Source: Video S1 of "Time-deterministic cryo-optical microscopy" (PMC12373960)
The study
The authors built an open-top chamber that sits on an inverted microscope, so that a liquid cryogen (isopentane and propane, about −185 °C) can be applied to living cells while they are being filmed. They test what this on-stage freezing does to cells and to fluorescent indicators.

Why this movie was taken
It is a test of the method on calcium activity, a fast cellular process. Cultured neonatal rat cardiomyocytes are loaded with the calcium indicator Fluo-4 (shown in orange, brighter when free calcium rises); trehalose was added to the buffer as a cryoprotectant. Conventional widefield fluorescence, single panel, acquired at 100 frames per second. A banner reads Live (red) or Cryofixed (blue). The clock is in ms, starts at −5000 ms, and 0 ms is the frame taken as cryofixation. The movie closes with a still of the frozen sample labelled as a long exposure. Each image's intensity was normalised for display to a selected area of the cells, so absolute brightness cannot be compared directly between frames. Scale bar 10 µm.

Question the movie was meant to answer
How do the Fluo-4 signal, its distribution and the shape of the cells behave before, during and after the cryogen is applied?

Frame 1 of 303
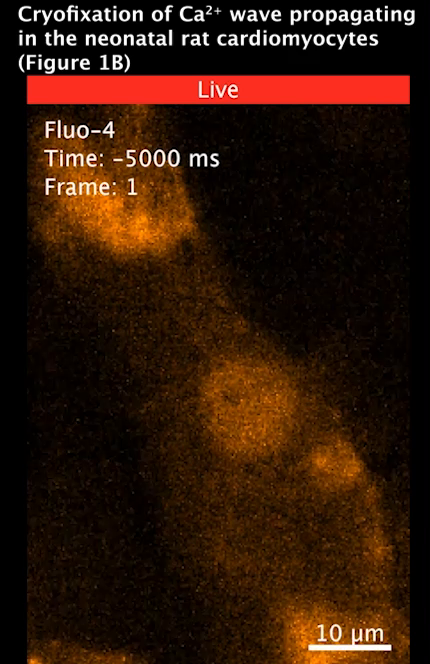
These neonatal rat heart cells run on a calcium cycle. In cardiomyocytes generally, depolarisation opens L-type channels, the entering calcium triggers ryanodine receptors on the sarcoplasmic reticulum, and the released calcium activates the myofilaments; SERCA and the sodium-calcium exchanger then clear it. Release can also spread from one release site to the next as a slower wave, when each site's calcium triggers its neighbours. Fluo-4 reports the free calcium. The experiment asks whether cryogen can halt this cycle mid-event, stopping diffusion, pumping and contraction before calcium redistributes.

Five seconds before freezing, only the middle of the cell is between releases: its broad, thin cytoplasm is faint and even. Toward the upper end Fluo-4 is about four times brighter and stops abruptly against the faint cytoplasm, so a calcium wave is probably already entering. A patch about 6 µm wide at the cell's edge, beside the nucleus, could be a second release just starting. A rounded body about 11 µm wide, probably the nucleus, stands out above the cytoplasm. Fluo-4 often reads brighter in nuclei, because the dye behaves differently there and the nucleus is thick in widefield, and calcium left from an earlier release could also linger there. The bright patch at the lower end may be a thicker region, a neighbouring cell, dye held in organelles or calcium still being cleared; one frame cannot separate these, but only a calcium signal should rise and fall over time.

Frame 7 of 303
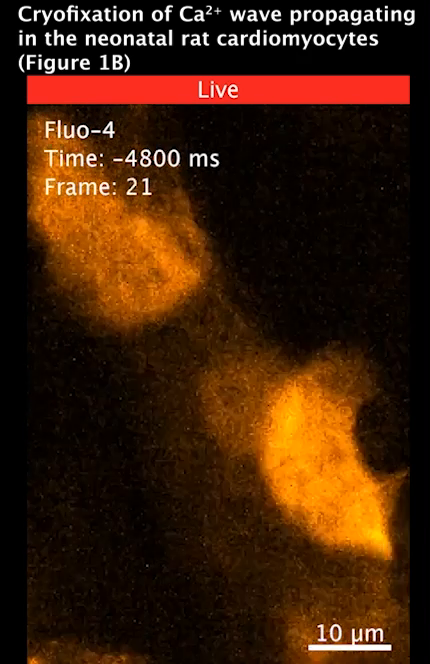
Two calcium waves are spreading through the cytoplasm, so both the bright upper end and the patch beside the nucleus were releases under way. The edge patch, about 6 µm wide at first, grows steadily into a crescent some 25 µm long that now overlaps the nuclear margin, while the upper front advances about 9 µm in 200 ms, roughly 45 µm/s.

An action potential would normally raise calcium almost everywhere at once, yet the cytoplasm between the fronts stays faint. Buffered diffusion alone should be slower over this distance and leave a fading, blurred edge. The sharp, sustained fronts therefore favour regenerative release, with calcium from one cluster of ryanodine receptors probably opening the next.

The crescent's concave outer side probably follows the cell margin, with release expanding inward and along it. Meanwhile the lower patch fades by about a third and the nucleus dims slightly, although resting cytoplasm beside them hardly changes. Both are therefore probably still clearing calcium from an earlier release that the movie did not catch. No clear contraction is visible.

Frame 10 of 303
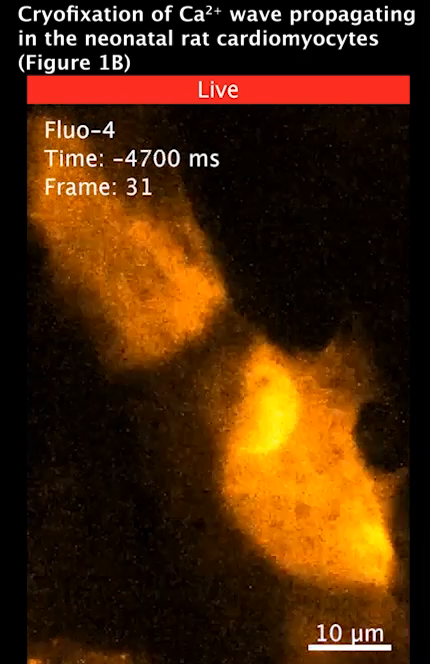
The lower calcium wave is now sweeping across the nucleus, while both waves keep advancing through the cytoplasm. Their fronts each move about 5 µm in 100 ms, still close to 45-50 µm/s. This steady pace, without the slowing expected of spreading by diffusion alone, supports regenerative release from one ryanodine-receptor cluster to the next. The faint gap between the fronts has roughly halved.

The nucleus brightens progressively from the side the wave reached first. Its lit part has crisp curved and lower borders matching the nuclear outline, whereas its other side fades where the front is still arriving. Calcium probably enters through nuclear pores, although release from the nuclear envelope is possible. Fluo-4's different behaviour in the nucleus and the nucleus's thickness could exaggerate the contrast, and widefield adds signal from cytoplasm above and below.

Cytoplasm just behind both fronts stays bright, so release still outweighs clearance there. Toward the upper end, which was activated earlier, Fluo-4 has already slipped by about an eighth, so clearance has begun at that wave's back. The cell margin shows no clear shortening.

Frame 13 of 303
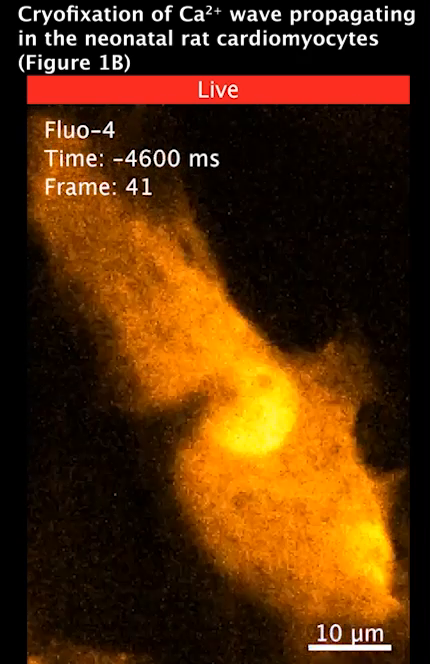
The two calcium waves have met and begun to merge beside the nucleus. They join first along the cell margin, where the faint gap was narrowest, leaving a closing notch of unactivated cytoplasm on the opposite side. No dark seam remains at the junction, so both probably travel through one continuous cytoplasm. In cardiomyocytes generally, colliding waves annihilate because ryanodine receptors behind each front are refractory and their stores depleted; whether that happens here is not yet visible.

Away from the junction, the fronts still advance 5-6 µm in 100 ms, so regenerative release continues into resting cytoplasm. The nuclear signal has spread from about half the nucleus to most of it, leaving the side facing the notch dimmest. Nuclear filling thus tracks the passing wave, consistent with calcium entry from surrounding cytoplasm. A persistent dim spot about 2 µm wide inside is probably a nucleolus. The notched cell margin stays put, so shortening remains undetectable.

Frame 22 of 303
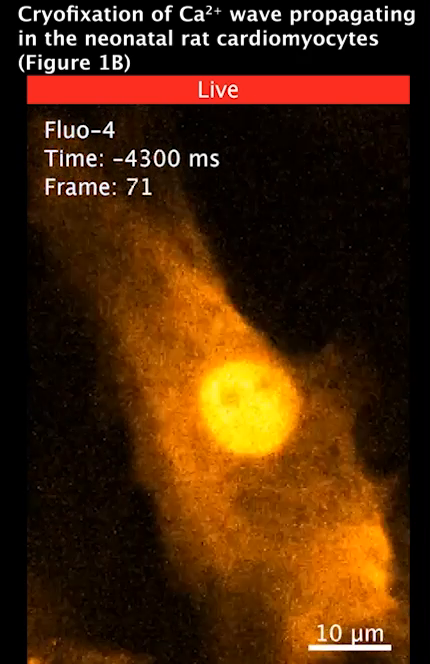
The colliding waves annihilate, and the cell moves from release into clearance. The notch of resting cytoplasm fills within about 60 ms, and no front re-emerges into cytoplasm already activated. This supports the refractoriness suggested earlier, since neither wave can re-excite release sites the other has just used.

Recovery then broadly follows the order of activation. Fluo-4 fades first toward the upper end and in the cytoplasm between the nucleus and the margin where the crescent began, while the opposite flank, activated last, stays brighter. SERCA is probably refilling the sarcoplasmic reticulum, with sodium-calcium exchange exporting some calcium.

The nucleus is now evenly filled, apart from two dim spots that are probably nucleoli, and it stands out increasingly from the fading cytoplasm. Without SERCA inside, nuclear calcium probably falls only as it leaves through the pores; normalisation hides its absolute change. A patch near the lower margin also stays bright, perhaps thicker cytoplasm or an overlapping neighbour. The nucleus and margins hold their positions, so contraction remains undetectable.

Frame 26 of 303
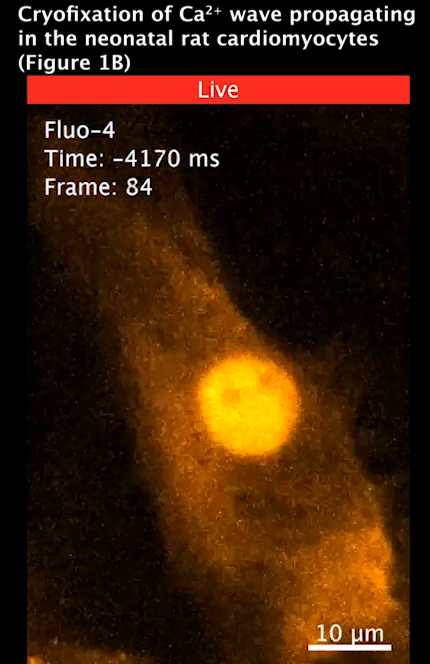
Clearance continues without any new release. Over these 130 ms Fluo-4 fades gradually throughout the cytoplasm, with no sharp retreating edge. That fits SERCA pumps spread through the sarcoplasmic reticulum, each lowering calcium locally, probably with some export by sodium-calcium exchange. The flank activated last still stands slightly above the rest but is now fading too, so the imprint of the waves' timing is being erased.

The nucleus dims less than the cytoplasm, and its contrast within each frame rises, a comparison less affected by normalisation than absolute brightness. This strengthens the idea that nuclear calcium lags because it must leave through the pores, although slower dye kinetics in the nucleus could contribute. Its rim facing the earliest-cleared cytoplasm is slightly dimmer, perhaps where calcium drains first, or simply where the nucleus is thinner.

The lower margin patch fades more slowly than the cytoplasm beside the nucleus, so thickness, a neighbouring cell or later activation all remain possible. The margins hold their positions.

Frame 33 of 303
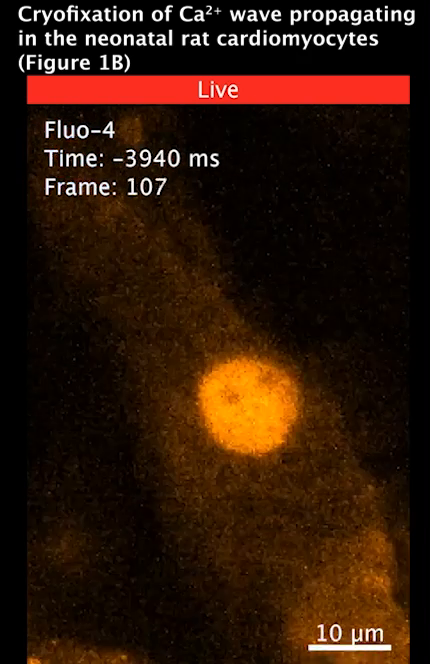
Clearance is nearly complete in the cytoplasm, and the cell is returning toward its resting calcium level. Fluo-4 falls mostly by about −4000 ms and more slowly afterwards, as expected when SERCA and sodium-calcium exchange have less free calcium to work on. The last-activated flank has sunk almost to the level of the surrounding cytoplasm, largely erasing the record of wave order.

The nucleus now dims visibly too, evenly and without changing outline, but remains far brighter than the cytoplasm. This fits calcium leaving through the pores down the gradient that the pumps created, although the nucleus already stood out before the wave reached it, so dye behaviour and thickness, or calcium left from an earlier release, probably explain part of the contrast.

The lower patch also fades, so its brightness included a calcium signal; what remains could be thickness or an overlapping neighbour. A small, faint spot at the cell's upper end in the latest frame might be a new release site, but it has yet to spread or persist.

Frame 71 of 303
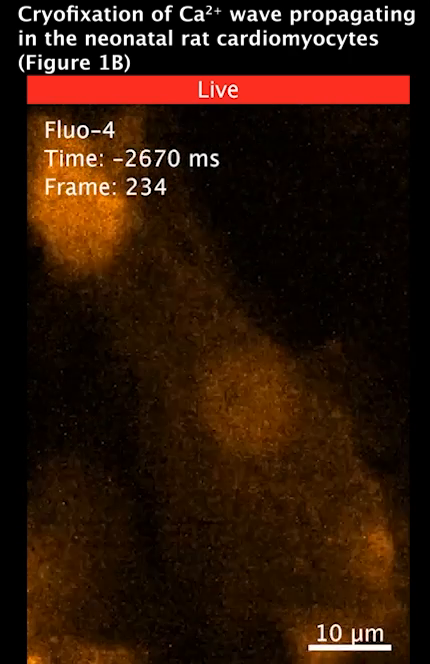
The cell has largely cleared its first waves and now begins releasing calcium again, at first without sustaining a cell-wide wave. The faint upper spot was a real start: from about −3740 ms its front covers 5-6 µm in 100 ms, a normal pace, then slows to a stop about 1 µm farther on by −3530 ms, and by −3300 ms the signal has faded without reaching the nucleus. Fluo-4 there peaks at only about four-fifths of its level in the first wave. Stores were probably only partly refilled, or receptors partly refractory, so each cluster gave too little calcium to trigger the next.

The margin below the nucleus then fires locally. The concave stretch where the first crescent began glows from about −3170 to −3000 ms, and a second spot about 7 µm along the margin takes over near −2970 ms, shifts outward and fades. Neither launches a wave. Small spots light near the upper margin from about −3000 ms, and after −2840 ms a bright zone builds at the upper end, about 12 µm wide by −2670 ms with a convex edge, perhaps a new wave gathering strength. Across a dark gap, a probable neighbouring cell also brightens slowly from about −3870 ms.

Meanwhile the nucleus dims toward a plateau still two to three times brighter than the cytoplasm. Slowly cleared calcium explains the fall, and dye behaviour and thickness probably the remainder. The lower patch mostly fades, favouring calcium over thickness.

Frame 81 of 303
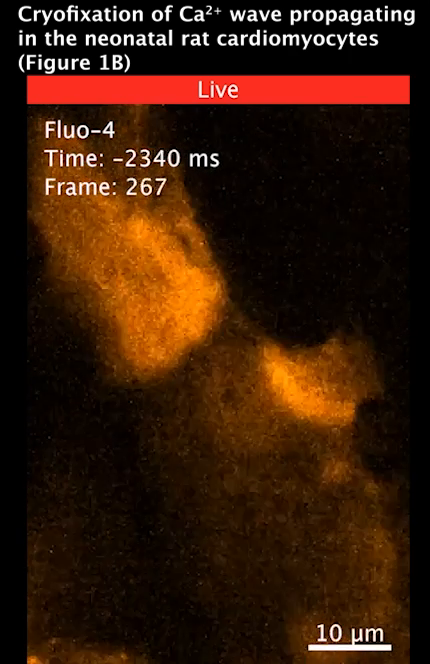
The cell now sustains a full calcium wave again, and a second one starts beside the nucleus. The bright upper zone was indeed a gathering wave, not a filling nucleus: its front travels about 17 µm through the cytoplasm in 330 ms. That is roughly 50 µm/s, close to the pace of the first waves, without obvious slowing. Unlike the upper attempt that died out, this one keeps going, so the stores and ryanodine receptors ahead have probably recovered enough to relay release.

From about −2500 ms, Fluo-4 rises faintly in the pointed margin next to the nucleus, then brightens sharply after −2400 ms into a crescent about 13 µm long facing the nucleus. This is a new origin: the first crescent began about 12 µm away, on the concave stretch of margin below, which is only now showing a small separate patch. More than one site along this edge can therefore start a wave, and which one leads probably depends on local store filling and receptor recovery. The outer margin is dimmer, possibly because it is thin or already clearing.

Dim cytoplasm still separates the two fronts, and the nucleus has not lit up. No contraction is evident.

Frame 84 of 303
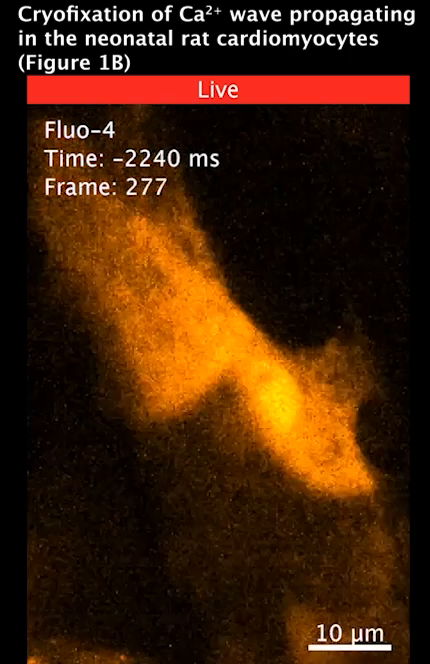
The two waves now meet and join along the cell margin between them, repeating the pattern of the first pair. The upper front advances more than 5 µm in 100 ms, 50-60 µm/s, so regenerative release is spreading at least at its earlier pace. Unactivated cytoplasm remains as a notch on the inner side, and no seam is visible at the new junction.

The second wave spreads inward and down the margin. Its downward advance looks faster, perhaps because it absorbs the small patch already lit ahead of it. That patch sits on the concave stretch where the first crescent began and where a local flash came and went about 0.7 s earlier, so the same release site probably keeps firing, but this time it is overtaken before it can lead.

An oval about 5 by 8 µm with a crisp outer border becomes the brightest structure by −2300 ms. This is probably the near side of the nucleus filling as the wave passes, as before, with nuclear dye behaviour and thickness adding contrast. The pointed outer margin stays at about half the brightness of the cytoplasm beside it without fading, so it is probably just thin rather than already clearing. The cell's edge shows no clear shortening.

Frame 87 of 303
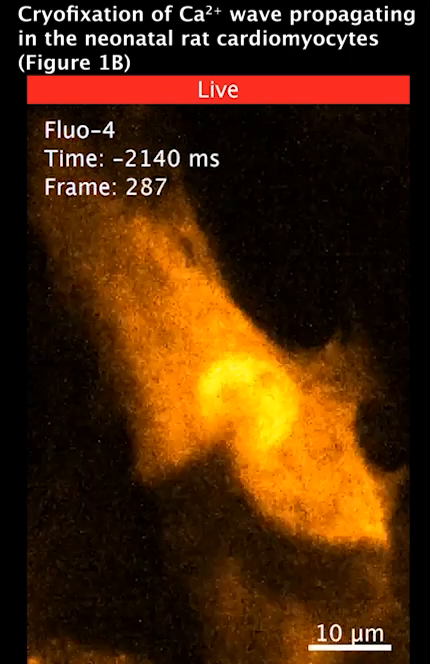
The paired waves are now closing around the nucleus, which fills from both sides. The oval seen earlier was indeed its near side: within about 40 ms the signal extends toward the upper wave, forming a horseshoe about 12 µm wide whose dim opening faces the notch of unactivated cytoplasm. This again fits calcium entering from whichever neighbouring cytoplasm has already been activated, with dye behaviour and thickness probably exaggerating the brightness.

Both fronts advance about 6-7 µm in 100 ms, slightly faster than before but without slowing or blurring, so regenerative release continues. The notch's tip retreats about as fast or a little faster, as expected where two fronts converge at an angle.

By −2140 ms, Fluo-4 also rises faintly in a patch well below the notch, separated from the fronts by dim cytoplasm. This is probably an independent release site, although an overlapping neighbour could be responsible. The cell margins show no clear shortening.

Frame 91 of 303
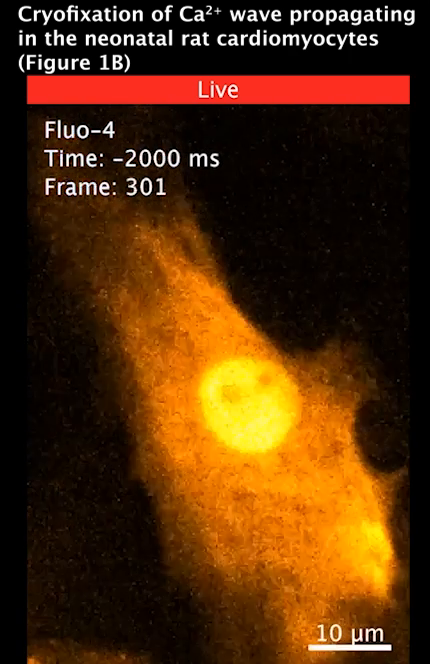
A third calcium wave helps the first two finish activating the cell. The patch below the notch was a genuine release site: its signal spreads upward to meet the descending fronts, leaving a narrow dim strip by −2070 ms that mostly disappears by −2040 ms. No seam remains, which favours one continuous cytoplasm over an overlapping neighbour. The lower front still moves about 5 µm in 100 ms, and none of the fronts visibly re-emerges into activated territory, as expected if the release sites there are refractory.

The nucleus fills evenly by −2100 ms, apart from the probable nucleoli. Clearance is already under way toward the upper end, which fades while the lower cytoplasm is still activating.

Along the lower margin, a bright spot appears by −2100 ms and lengthens to about 10 µm as the front passes. A patch near there also stayed bright after the first waves, so thicker cytoplasm or stronger local release is likely. The margins show no clear shortening.

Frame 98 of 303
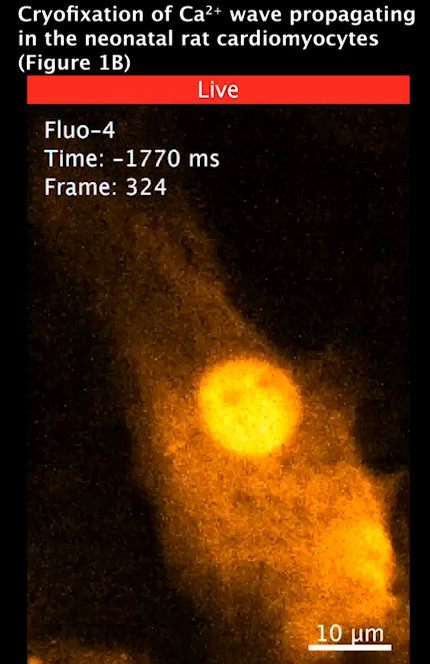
The cell has passed from release into clearance, and recovery again follows the order of activation. Fluo-4 fades first in the upper cytoplasm and in the pointed margin beside the nucleus, where the first two waves began, while the lower cytoplasm, activated last, remains brighter. The fading is graded, with no sharp retreating edge, and the contrast within each frame means normalisation alone cannot explain it. SERCA is probably lowering calcium locally everywhere, with each region's clearance starting when its own release ended.

The nucleus again lags, standing out more as its surroundings darken. By −1770 ms its rim facing the cleared upper cytoplasm and pointed margin is slightly dimmer, as in the first cycle. That repetition supports calcium leaving toward the earliest-cleared side, although a thinner rim could look the same.

The lower margin patch also lingers, now broader and softer. Late activation or thickness could explain this, or perhaps an out-of-focus second nucleus. No new front appears, and the margins show no clear shortening.

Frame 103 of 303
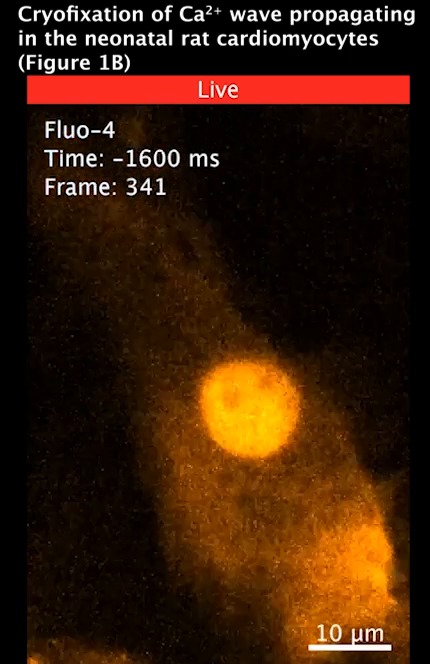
Clearance continues without new release, and the lower cytoplasm is now catching up with the upper. Over these 170 ms, Fluo-4 falls steadily below the nucleus, largely erasing the difference left by the order in which the waves arrived. Since the regions activated last fade in place, without a retreating edge, each is probably being cleared by its own SERCA pumps, with sodium-calcium exchange helping at the membrane.

The nucleus dims later and less than the cytoplasm around it. Its rim facing the earliest-cleared cytoplasm remains dimmer throughout, with no sign of evening out. Calcium draining first on that side could keep it low, but so persistent a difference also fits a thinner rim or the probable nucleolus lying there.

The patch at the lower margin also lags, and its inner border stands out more as its surroundings darken. It does not spread, so a new wave is unlikely. An out-of-focus second nucleus remains possible, but it lacks a crisp, round outline; thicker cytoplasm or slower local clearance would also fit. Shortening remains undetectable.

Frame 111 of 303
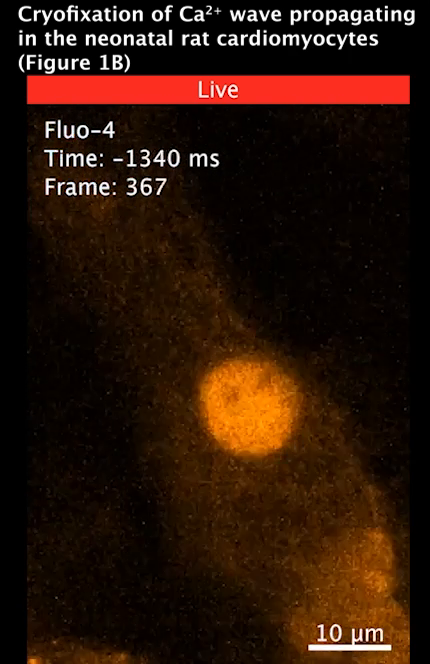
The cell is finishing clearance of its second set of waves, and its cytoplasm is back near the resting calcium level. Above the nucleus Fluo-4 was already close to its floor; below it, where activation came last, the signal keeps falling for about 200 ms before levelling off near −1340 ms. As in the first cycle, the slowing fits SERCA and sodium-calcium exchange having less free calcium left to remove. The pumped calcium is probably refilling the stores, but no new release site appears yet.

The nucleus now dims steadily and fairly evenly while keeping its outline and probable nucleoli, yet remains by far the brightest structure. Cytoplasmic calcium is already low, so export through the pores probably limits its decline, with slower dye kinetics a possible contributor.

The lower margin patch fades faster than the nucleus, leaving a weak remnant at the cell edge. This weakens the second-nucleus idea, since a nucleus should lag similarly, and favours late-clearing or thicker cytoplasm. Shortening remains undetectable.

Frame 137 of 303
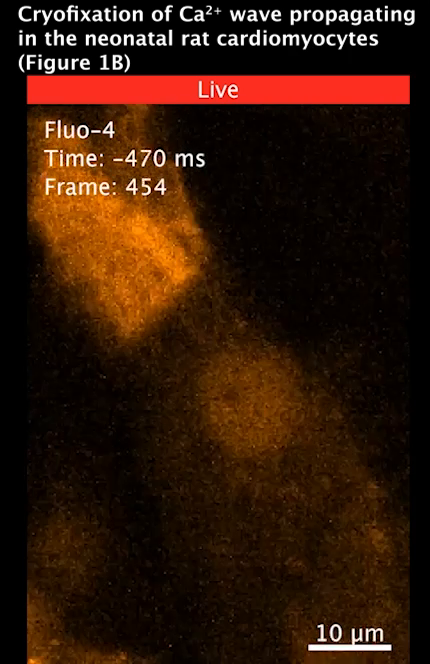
The cell has recovered enough to launch a third calcium wave, about 2 s after the upper wave of the last round. That spacing fits the time needed for SERCA to refill the stores and for ryanodine receptors to regain excitability. A faint spot near the upper margin at −900 ms is gone by −770 ms, probably a local release too weak to recruit its neighbours. The wave itself enters from the upper end at the field's edge, so its origin may lie outside it. Its sharp front heads for the nucleus at about 50 µm/s, the earlier regenerative pace, and by −470 ms spans the cell.

The concave margin where the first crescent began gives only a faint flicker near −830 ms, and the pointed margin that started a wave in the second round stays dark, so this wave advances alone. The nucleus meanwhile keeps dimming as calcium drains out, but it remains two to three times brighter than the cytoplasm, about where it settled before the second round. That returning level is probably its resting contrast, set by dye behaviour and thickness. Across a dark gap, what is probably the neighbouring cell brightens faintly again. No shortening is evident.

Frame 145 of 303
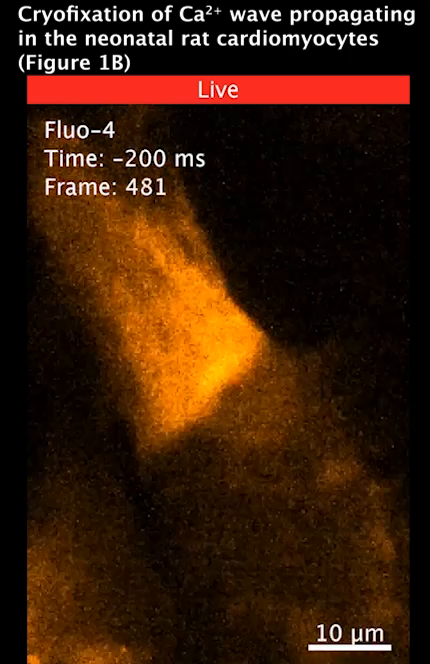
The third wave keeps relaying release through the cytoplasm and reaches the near side of the nucleus, 200 ms before the planned freeze. Its front advances about 14 µm in 270 ms, roughly 50 µm/s, and stays sharp, as regenerative release should. A brighter strip just behind the front by −200 ms lies at the nuclear edge, so calcium is probably starting to enter the nucleus, although strong local cytoplasmic release would look similar.

The wave now also has a back: Fluo-4 fades toward the upper end while the front is still recruiting new sites. Release and clearance are therefore running at once in different parts of the same cell, giving the freeze a steep calcium gradient to preserve.

Ahead of the front, a patch about 4 µm wide brightens from about −230 ms on the concave margin. This is the stretch where the first crescent began, flashing locally once more without so far launching a wave, while the pointed margin stays dark. The neighbouring cell across the gap also brightens. No shortening is evident.

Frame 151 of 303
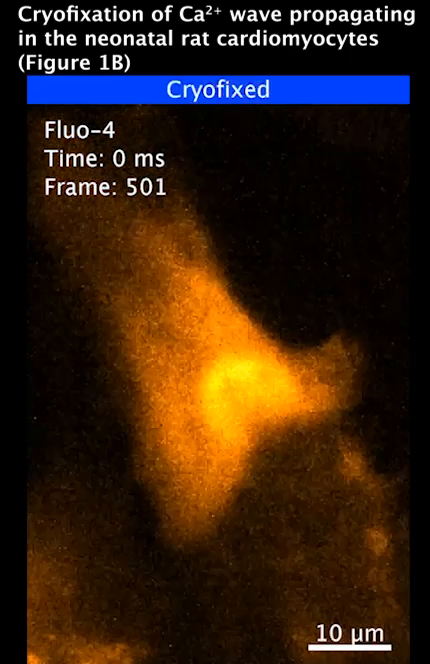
The third wave is caught mid-flight at the frame taken as cryofixation. Over the final 200 ms its front wraps around the nucleus, advancing 9-10 µm along the far flank and at a similar 45-50 µm/s on the near one, but only about 7 µm across the nuclear region, so a once fairly straight front becomes notched. The nucleus, lacking sarcoplasmic reticulum, probably hinders the relay while release sites around it carry it onward.

The bright strip was indeed the nuclear edge: calcium fills the nucleus from the side reached first, as a crescent, then a horseshoe. The flash on the concave margin dies down by about −100 ms without starting a wave, and another small spot below the nucleus, lit near −130 ms, fades within about 100 ms. The pointed margin lights progressively outward from the nucleus, recruited by the wave rather than leading it as in the second round.

At 0 ms the upper end is fading while cytoplasm beyond the notch remains inactive. Probable nucleoli blur, perhaps through calcium mixing or a freezing-related focus change. The cell outline holds, but one frame cannot show arrest; the front must now stay put.

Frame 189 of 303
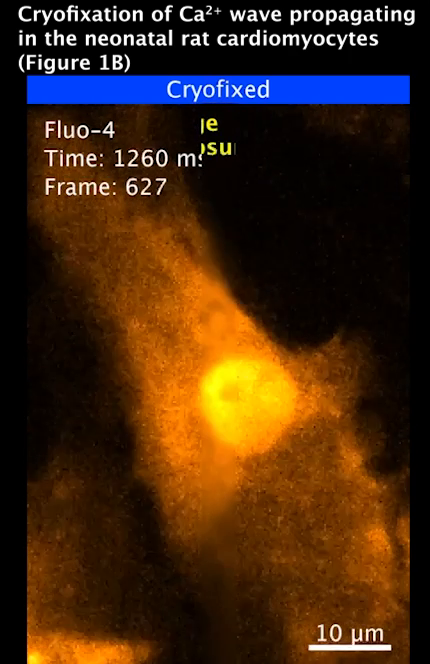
The cryogen has stopped the calcium wave, its relay and its clearance together. Along both flanks the front moves less than 1 µm after 0 ms and is still by about 60 ms, when a live wave would have covered about 3 µm; over the nucleus its edge creeps some 1.5 µm before settling. It then holds through 1260 ms with the notch below the nucleus still open, whereas live notches closed within tenths of a second. The activated cytoplasm does not drain either, so release, diffusion and pumping have all probably ceased. Margins shift by no more than about half a micrometre as freezing takes hold, then nothing moves, and no rupture is visible.

The gradient is preserved in position but not in strength. From the first tens of milliseconds, cytoplasm ahead of the front brightens from about a fifth to nearly half of the activated level, levelling off near 470 ms. Because this continues after the front has stopped and occurs both near and far from it, leakage from the front is an unlikely cause. Cooling perhaps raises emission from calcium-poor Fluo-4; dim cells also gain most in a second sample of this study frozen without trehalose. However, the neighbour across the gap hardly changes, so normalisation or another effect may contribute.

The nucleus now shows its full outline as its last dim side brightens too. Its nucleoli return by about 60 ms, so the blur at 0 ms was more likely a transient optical disturbance than calcium mixing.

